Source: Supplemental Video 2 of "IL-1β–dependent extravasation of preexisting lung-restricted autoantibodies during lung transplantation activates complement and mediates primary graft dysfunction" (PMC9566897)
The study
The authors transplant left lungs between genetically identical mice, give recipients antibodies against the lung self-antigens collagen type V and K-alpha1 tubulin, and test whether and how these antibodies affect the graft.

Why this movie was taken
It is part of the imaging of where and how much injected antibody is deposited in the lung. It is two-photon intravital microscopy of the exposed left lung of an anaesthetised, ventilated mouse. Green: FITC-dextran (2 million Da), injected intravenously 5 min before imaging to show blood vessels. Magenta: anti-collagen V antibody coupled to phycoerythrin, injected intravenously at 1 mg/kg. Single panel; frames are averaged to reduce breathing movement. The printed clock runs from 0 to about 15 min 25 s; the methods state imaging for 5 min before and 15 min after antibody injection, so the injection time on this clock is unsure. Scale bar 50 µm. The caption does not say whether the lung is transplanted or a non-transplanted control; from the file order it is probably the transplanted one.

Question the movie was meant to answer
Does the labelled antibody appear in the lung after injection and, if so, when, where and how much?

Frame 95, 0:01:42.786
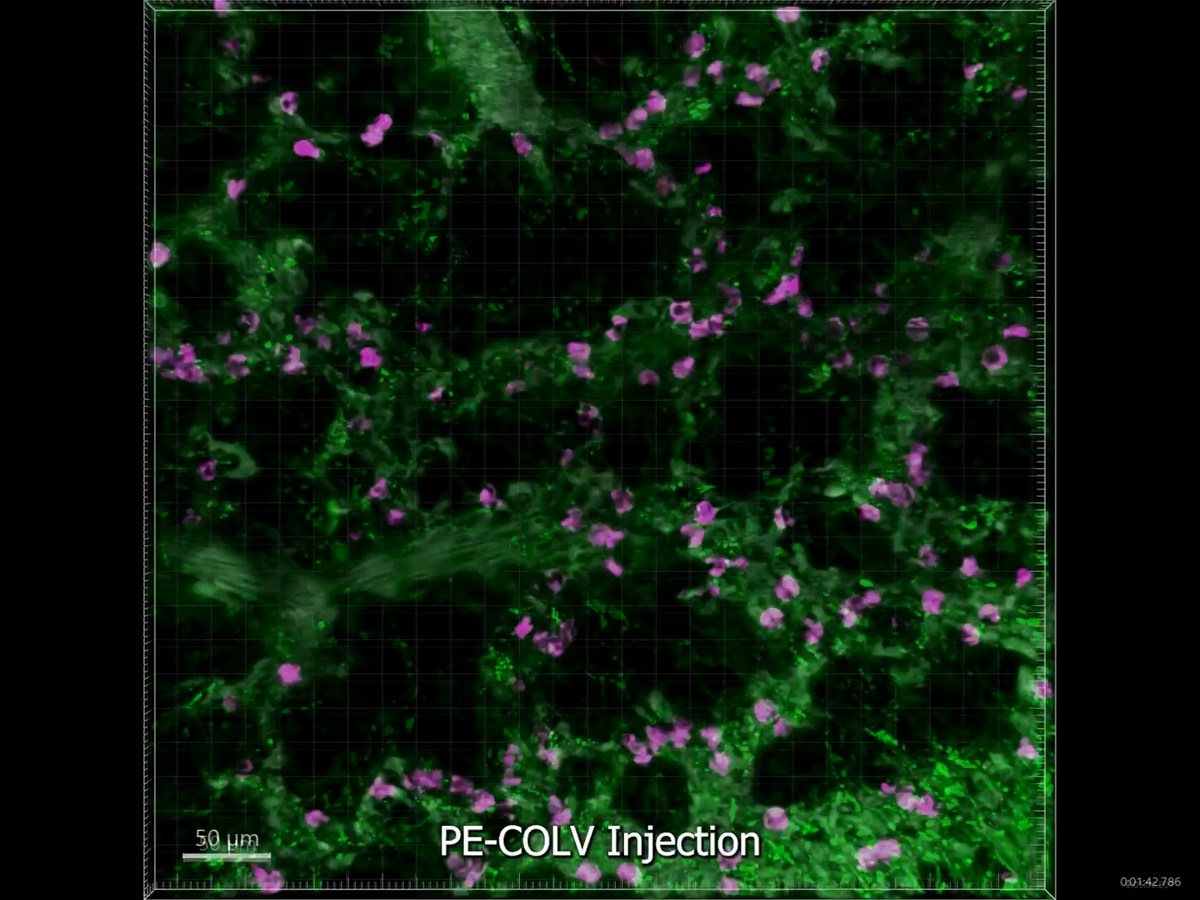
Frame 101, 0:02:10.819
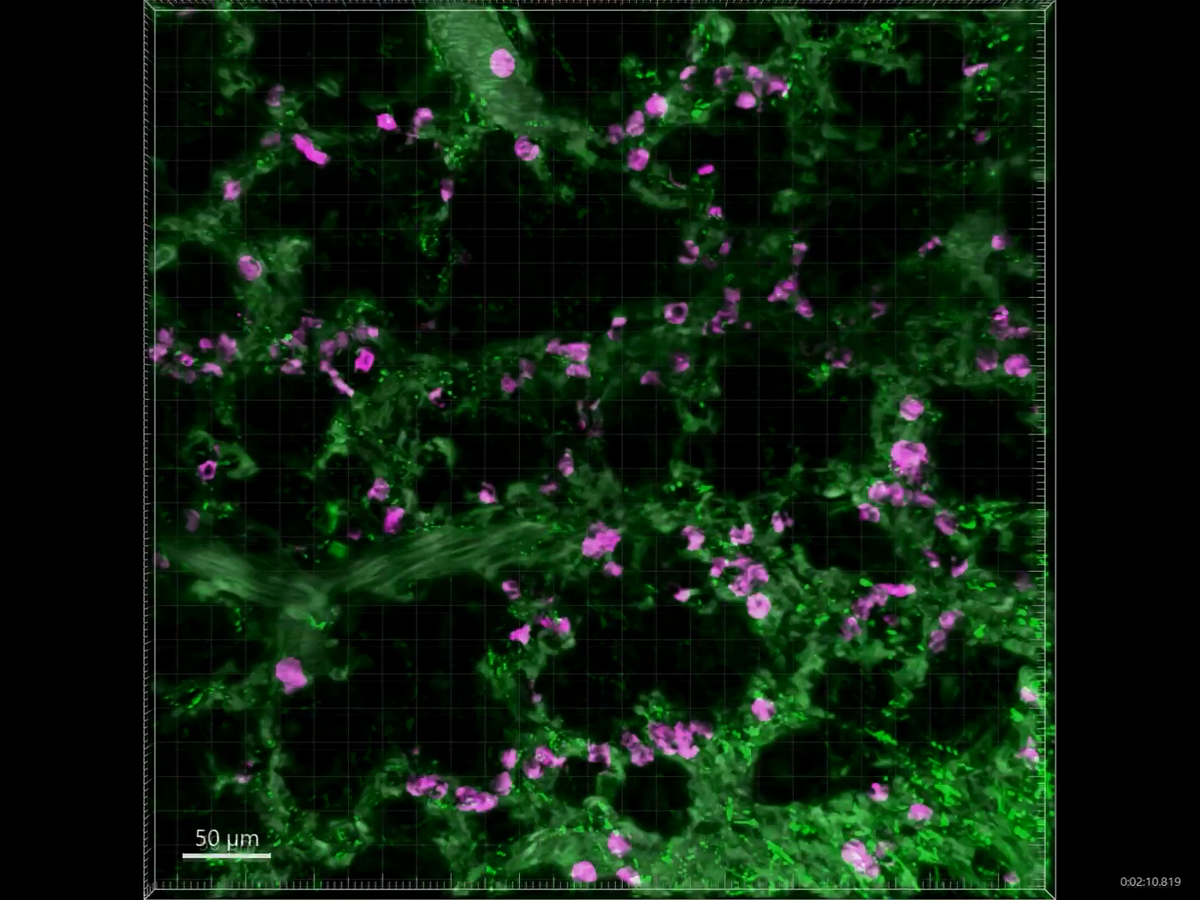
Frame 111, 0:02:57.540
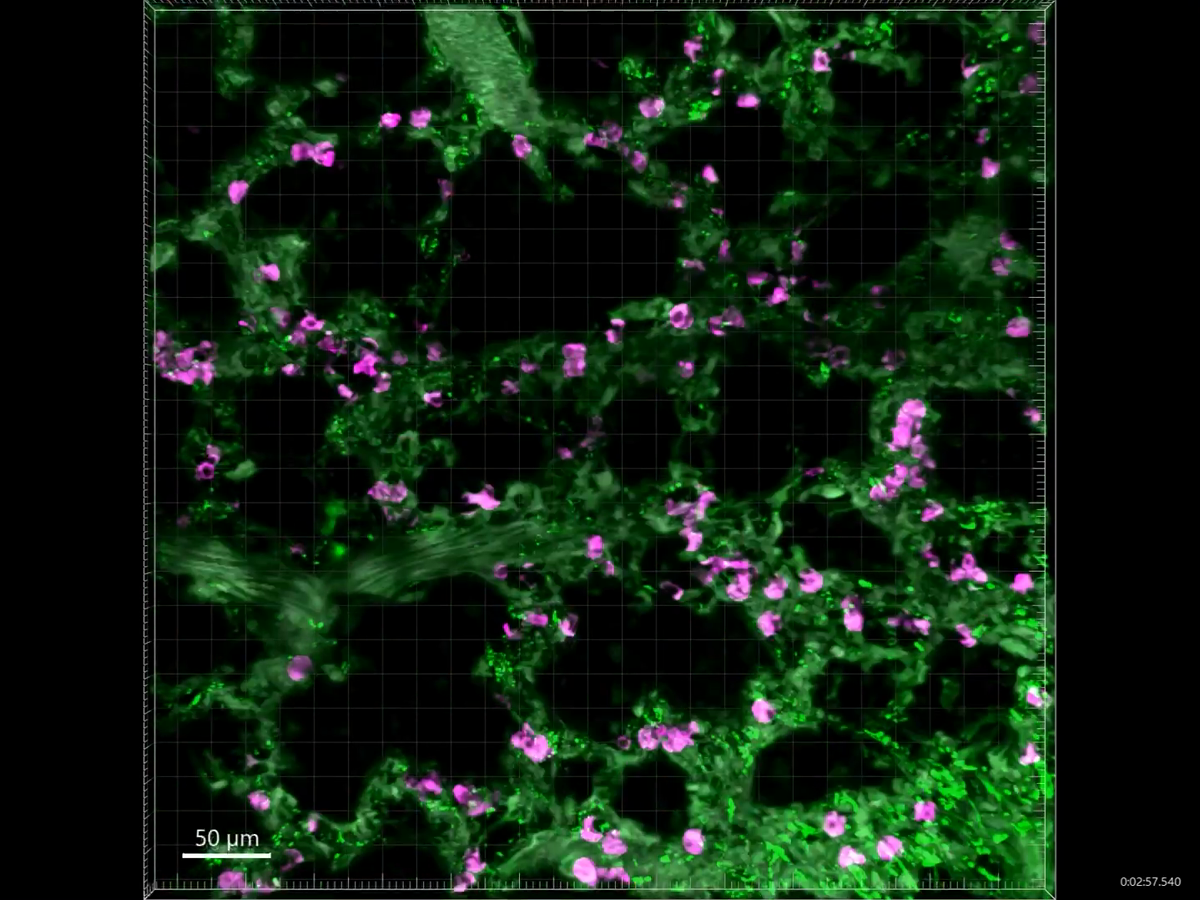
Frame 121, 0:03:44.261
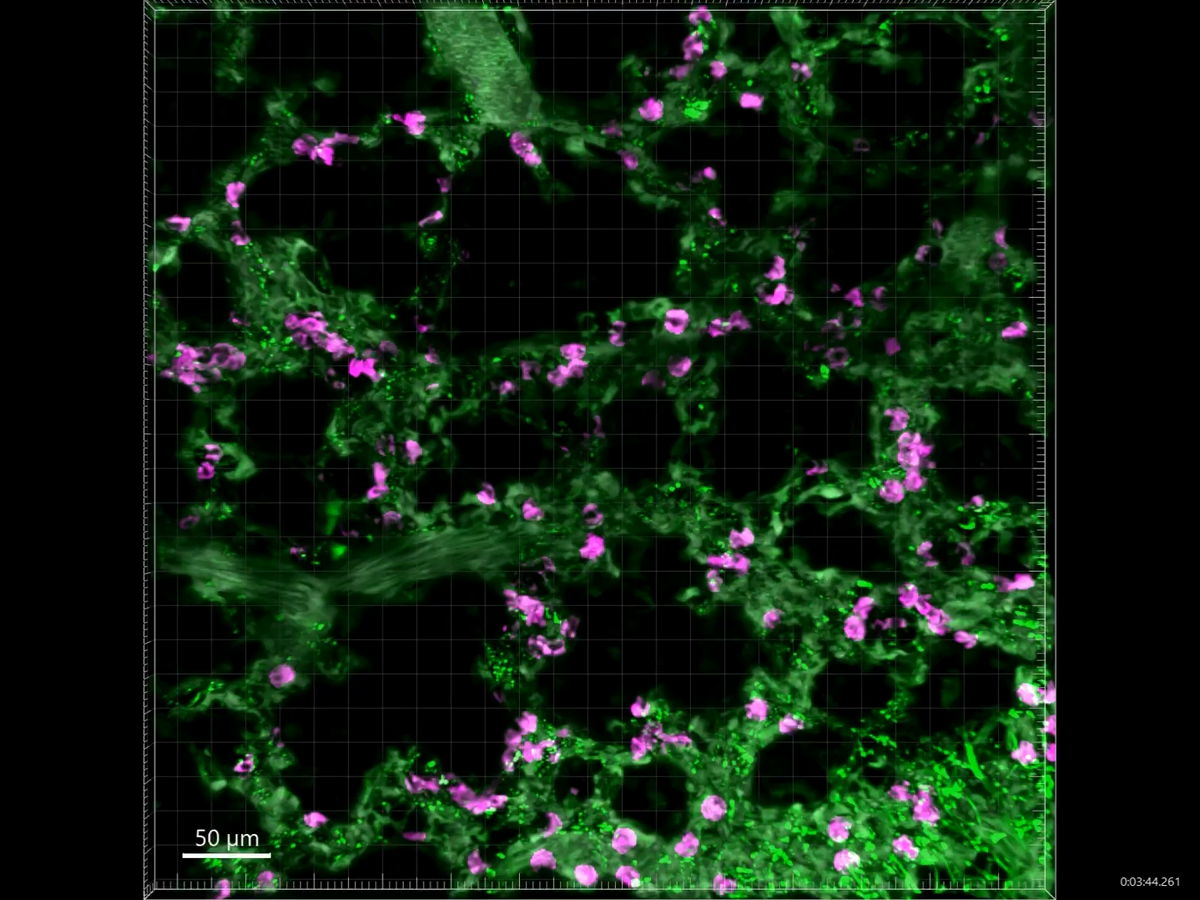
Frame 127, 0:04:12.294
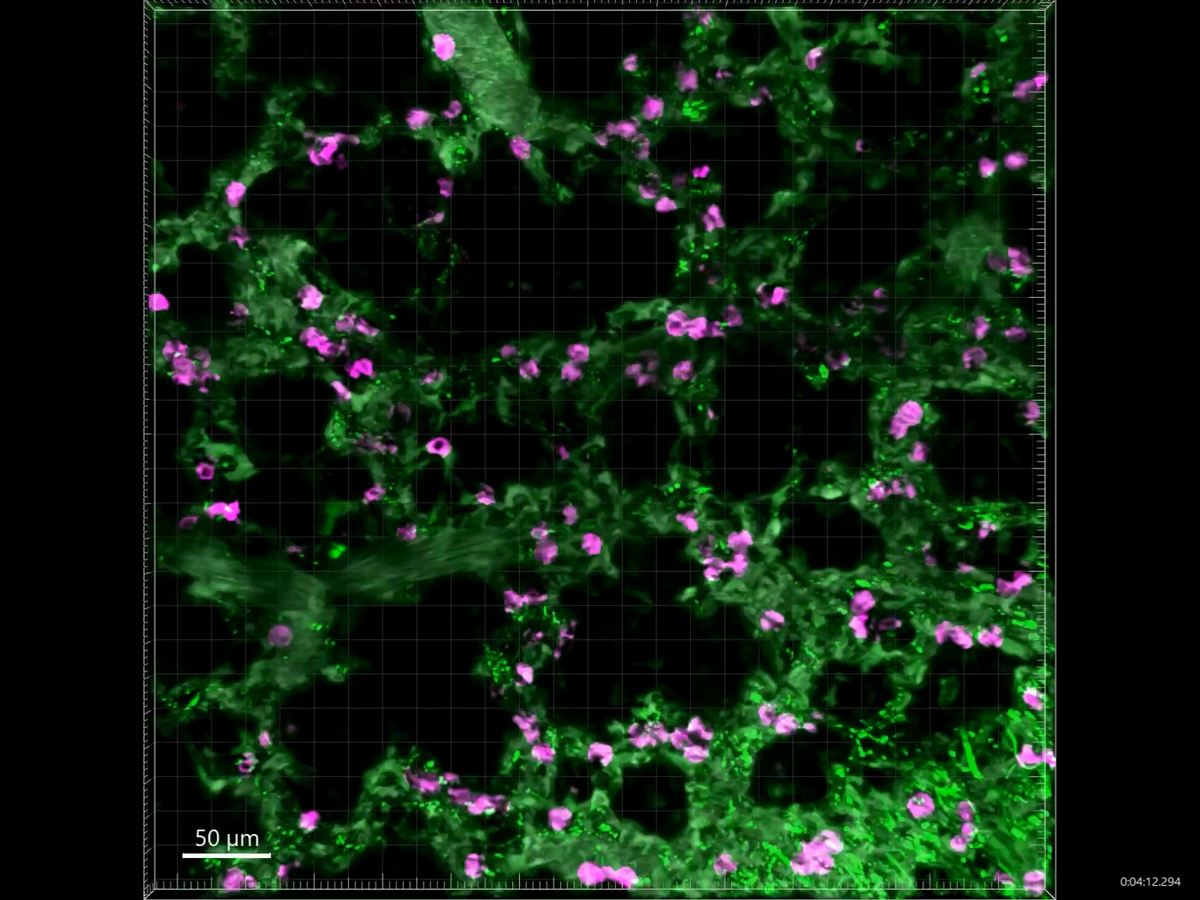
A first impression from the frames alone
Strong labelling of mobile leukocyte-like cells is already at plateau when the post-injection clip becomes measurable. The first measurable post-injection images show bright rings and crescents that change place between refreshes, rather than fibrils. Abundant plasma IgG normally competes for Fc receptors, so fast, strong labelling by a small added dose needs an explanation. Candidates are aggregated or multivalent conjugate, immune complexes, phycoerythrin uptake, or collagen V already carried on the cells. The deposition target may therefore be a blood cell as much as exposed matrix. Similar cell labelling in the control lung means this is not graft-specific.

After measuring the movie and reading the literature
Injected lung autoantibody lights up mobile blood-cell-like cells
When a fluorescent antibody against a lung collagen is injected into a mouse, the brightest signal in one transplanted and one normal lung sits on compact, white-blood-cell-sized cells, many of them moving and already bright in the first recorded image, with the rest mostly a faint glow in blood-filled areas, so the picture read as antibody deposited in the graft may partly count labelled white blood cells.

The deciding tests are missing: no leukocyte marker, and no PE-isotype, Fab or Fc-blocked movie. What follows establishes where the label is, in one transplanted and one control lung, not why.

The movie asks where an anti-collagen V antibody goes. Matrix binding predicts fixed lines or patches. The bright label is instead cell-shaped: 3108 of 3239 detections in the main movie, and 1400 of 1400 in the control, are 5-20 um across; only 36 and 4 are long. About half of the positions in the main movie are still occupied at the next update and a fifth after 20 updates, against 5-6% by chance. Drift is too slow to explain the short-term turnover. A static part, about 20% (main) and 36-39% (control) of usual magenta area, remains; this could be adherent cells or tissue.

Cells do not hold all the label. They account for 57% of red in main and 32% in control. The remainder is faint and 86-93% lies where vessel dye lies, as circulating conjugate would. Capillary and wall are not resolved, however, and the main total non-cell red did not fall while large-vessel red did. Some matrix binding is therefore not excluded.

On timing, the apparent rise is largely a cross-fade between clips. After unmixing, the brightest main cells are at 196-202 at clip start and 207-225 later. Mask-average red rose early, and the control may also rise before it falls. 'Bright from the first image' is safe; 'instant plateau' and a binding rate are not, because the injection-to-clip delay is unknown.

The same kind of cell in the control means labelling is not graft-specific. It is less abundant there, 30-67 peaks per frame against 113-171. That might follow leukocyte number, since transplanted lungs hold several-fold more neutrophils than naive ones even with isotype antibody, but display gain may differ and this is inference.

Fc capture of a rabbit polyclonal IgG-PE conjugate is the likeliest cause. Methods describe no Fc block, PE-isotype injection or aggregate check. The nearest paper opened found an isotype antibody on CD11b+ cells at the same dose, with an engineered Fc. Collagen V on cells remains possible, and Fig 1F's sparser 'Isotype' panel would support antigen dependence if that antibody was the injected dye.

Suppl Fig 1 already shows the spots at '0 min' in both lungs and calls them deposition; the passages read do not identify them as mobile cells. This bears on the imaging, not on the complement and graft-function data.

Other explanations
1. Collagen V or collagen V-bearing fragments on blood cells, bound through Fab: rings fit; untested; Fig 1F 'Isotype' could support it; label in an untransplanted lung argues against a graft-released antigen as sole source. ~0.15.
2. Contaminating anti-leukocyte activity in the polyclonal serum: untested. ~0.08.
3. Immune complexes with antibody given before imaging: the control is labelled PBS in Suppl Fig 1, so this cannot be the general cause; whether the imaged recipient was pre-dosed is not stated. ~0.05.
4. Exposed matrix as the source of the BRIGHT objects: against it, only 36/3239 and 4/1400 long objects and turnover; for it, the static 20-39%. ~0.05. Matrix as part of the DIM red is not excluded: that red lies in green-rich areas as plasma would, but septal wall and capillary are not resolved, and main total non-cell red did not fall as lumen red did.
5. Artefact (autofluorescence, spill-over, fade): no red before injection; cells seen after the fade ends. <0.03 for the cells. The fade and unknown injection-to-clip delay do make labelling speed unmeasurable.

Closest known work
Nearest: PMC8941111 (opened at passages): i.v. fluorescent antibodies, 1 mg/kg, two-photon plus flow; isotype bound CD45+, especially CD11b+ cells, ascribed to Fc. Differs: tumour/spleen, Alexa 488, engineered Fc, sampled a day later. What is left as new: the apparent same effect for a lung autoantibody in lung capillaries, visible at the first post image, in a movie used as evidence of graft deposition.
PMC4593833 (opened at passages): i.v. PE-anti-CD45 marks the vascular leukocyte pool of mouse lung. Same compartment and dye; differs: leukocyte-specific antibody, flow cytometry.
PMC11235341 (opened at passages): review; such antibodies can engage Fc-receptor cells, role of non-classical monocytes left open; no labelled mobile cells in the passages read.
PMC8089477 (not opened; search text): marginated lung neutrophils capture bacteria within seconds.
PMC9606225 (not opened; search text): Fc-gamma-RIV, neutrophils and immune complexes in skin.

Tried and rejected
My own draft claims that nearly all signal is on cells and that cells in the large vessel are spheres: both rejected by a check (57% and 32% on cells; 3 of 12 lumen blobs round). Onset kinetics from the fade: apparent rise is largely opacity; the two early brightness measures disagree, so no rate is claimed. Fade fraction from static border pixels disagreed between layers in main; the clock estimate was used. First vessel region misplaced, replaced. Plasma decline as proof of bound cell label: weakened, since main total non-cell red did not fall. Absolute brightness between movies not compared (display gain unknown). Direct PE-Fc-receptor binding: no usable open paper found.

